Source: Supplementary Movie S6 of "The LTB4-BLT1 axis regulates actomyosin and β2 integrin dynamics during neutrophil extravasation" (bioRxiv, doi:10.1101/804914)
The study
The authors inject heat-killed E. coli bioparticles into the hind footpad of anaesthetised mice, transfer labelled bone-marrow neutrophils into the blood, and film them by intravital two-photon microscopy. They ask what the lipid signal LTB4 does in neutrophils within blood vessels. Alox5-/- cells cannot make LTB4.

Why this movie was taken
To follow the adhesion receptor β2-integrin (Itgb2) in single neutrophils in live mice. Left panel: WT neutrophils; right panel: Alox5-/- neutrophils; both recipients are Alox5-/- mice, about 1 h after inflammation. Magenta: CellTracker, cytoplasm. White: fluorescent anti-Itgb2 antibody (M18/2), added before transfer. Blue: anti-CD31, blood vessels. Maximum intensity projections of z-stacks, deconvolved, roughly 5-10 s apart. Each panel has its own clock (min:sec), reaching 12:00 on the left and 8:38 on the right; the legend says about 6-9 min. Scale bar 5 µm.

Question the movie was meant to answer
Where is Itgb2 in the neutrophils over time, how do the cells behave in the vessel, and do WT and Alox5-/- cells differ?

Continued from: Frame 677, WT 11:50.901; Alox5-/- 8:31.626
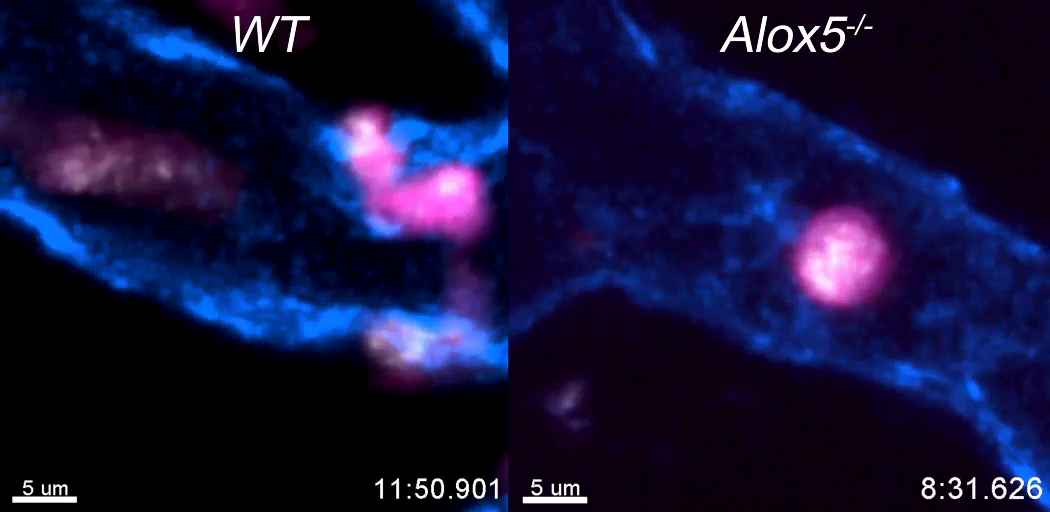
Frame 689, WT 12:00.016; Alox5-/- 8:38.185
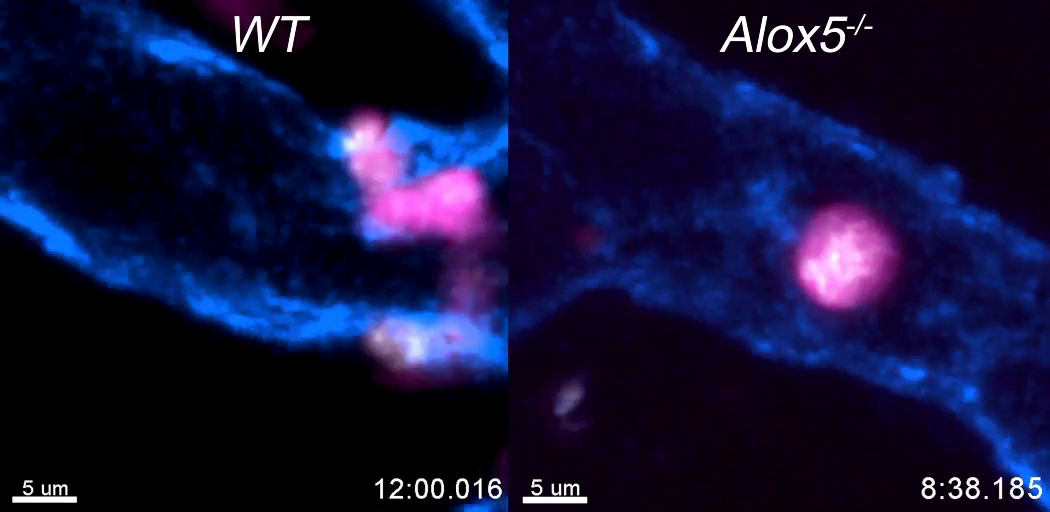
The WT vessel wall keeps its attached neutrophils while losing another to flow. The upstream cell with speckled Itgb2 is gone within 9 s, so if it left downstream it moved at about 3 µm/s or more, which fits rolling or loose transit and supports motion as the cause of its stretched look.

The neutrophil at the endothelial fold pauses, its lobe tip staying within about 1 µm. Itgb2 fades in the lobe and remains clearest in the anchored end and adjoining arm, modestly supporting a uropod-like rear. The weakly labelled cell stays stretched between it and the lower wall, favouring attachment over passage; the lower-wall neutrophil still pauses.

The Alox5-/- neutrophil ends as it began, round and held, with broad, shifting Itgb2. Across the movie, WT cells polarise, cluster Itgb2 transiently and apparently exit, whereas this cell does none of these. That fits LTB4 promoting polarisation after capture, but a single Alox5-/- cell in a different vessel cannot prove it.

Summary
Neutrophils captured from blood must arrest through integrins, polarise and crawl before leaving the vessel. WT neutrophils moved through much of this sequence. Several passed within 9-18 s, consistent with rolling, and a weakly labelled cell shifted along the wall before sliding off at 3:47, as another cell passed it. The tracked cell held its place from 0:00, changing shape while Itgb2 repeatedly gathered into clusters and dispersed, until overlap blurred its identity after about 5:00. Another cell, stopped by 4:42, spread along the endothelium and gathered Itgb2 at its downstream pole by 5:28. It then rounded up and, from 6:31 to 8:03, appeared to cross the endothelium, with an Itgb2 cluster at the wall, before moving along the outer side until about 10:19. At the opposite wall, a bright, Itgb2-rich neutrophil emerged over a dimmer one from 9:43 and advanced a lobe about 7 µm along an endothelial fold between 10:19 and 11:50. The Alox5-/- neutrophil stayed round and in the lumen for 8:38, moving no more than about 0.6 µm relative to its vessel. Actomyosin probably drove the WT rearrangements, but was not imaged.

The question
The movie answers partly. In WT neutrophils, Itgb2 alternates between dispersed patches and compact clusters: facing neighbours (1:49, 3:11), at one pole (5:46), at an apparent crossing site (6:59), in a bright mass near the wall (10:01) and at an anchored rear (11:50). These cells pass, arrest, change shape, crawl and apparently exit. In the Alox5-/- cell, Itgb2 stays broad and shifting, without a lasting pole (0:00, 1:58, 4:09, 8:38), and the cell neither spreads nor crawls. This fits neutrophil-made LTB4 promoting Itgb2 redistribution and polarisation. One mutant cell, different vessels and overlapping WT cells prevent a firm genotype conclusion, and the antibody does not report integrin activation.

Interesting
Itgb2 condenses where the WT cell apparently crosses and remains after its luminal part disappears (6:59-8:03), while CellTracker lost from the lumen reappears at the wall. It could anchor the crossing neck or collect in the retracting rear. Confidence is moderate to high for the cluster, moderate for exit. Three-dimensional views with an activation-sensitive β2 antibody and acute β2 blockade would test this.

The Alox5-/- cell stays held without spreading, suggesting that retention can be separated from polarisation; in the study's wider-field movie S3, three Alox5-/- neutrophils also stayed put for about 11 min. They could instead be in slow flow or tethered by selectins. Confidence is high for the behaviour, low for its cause. Tracking many cells with flow measurement, β2 or selectin blockade, and local LTB4 would distinguish these.

A bright neutrophil emerges lumenward from the opposite wall at 9:43-10:19, beside a dimmer cell. It could be re-entering the vessel, as neutrophils can elsewhere (PMC4504024), or crawling from behind the wall's curve. Confidence is moderate for two cells, low for re-entry; single optical planes would decide. Separately, a CD31-bright strand joins the crossing-side wall at 8:12-8:21 and folds against it by 9:34. Deformed endothelium or platelets could explain it; VE-cadherin and platelet labels would tell.

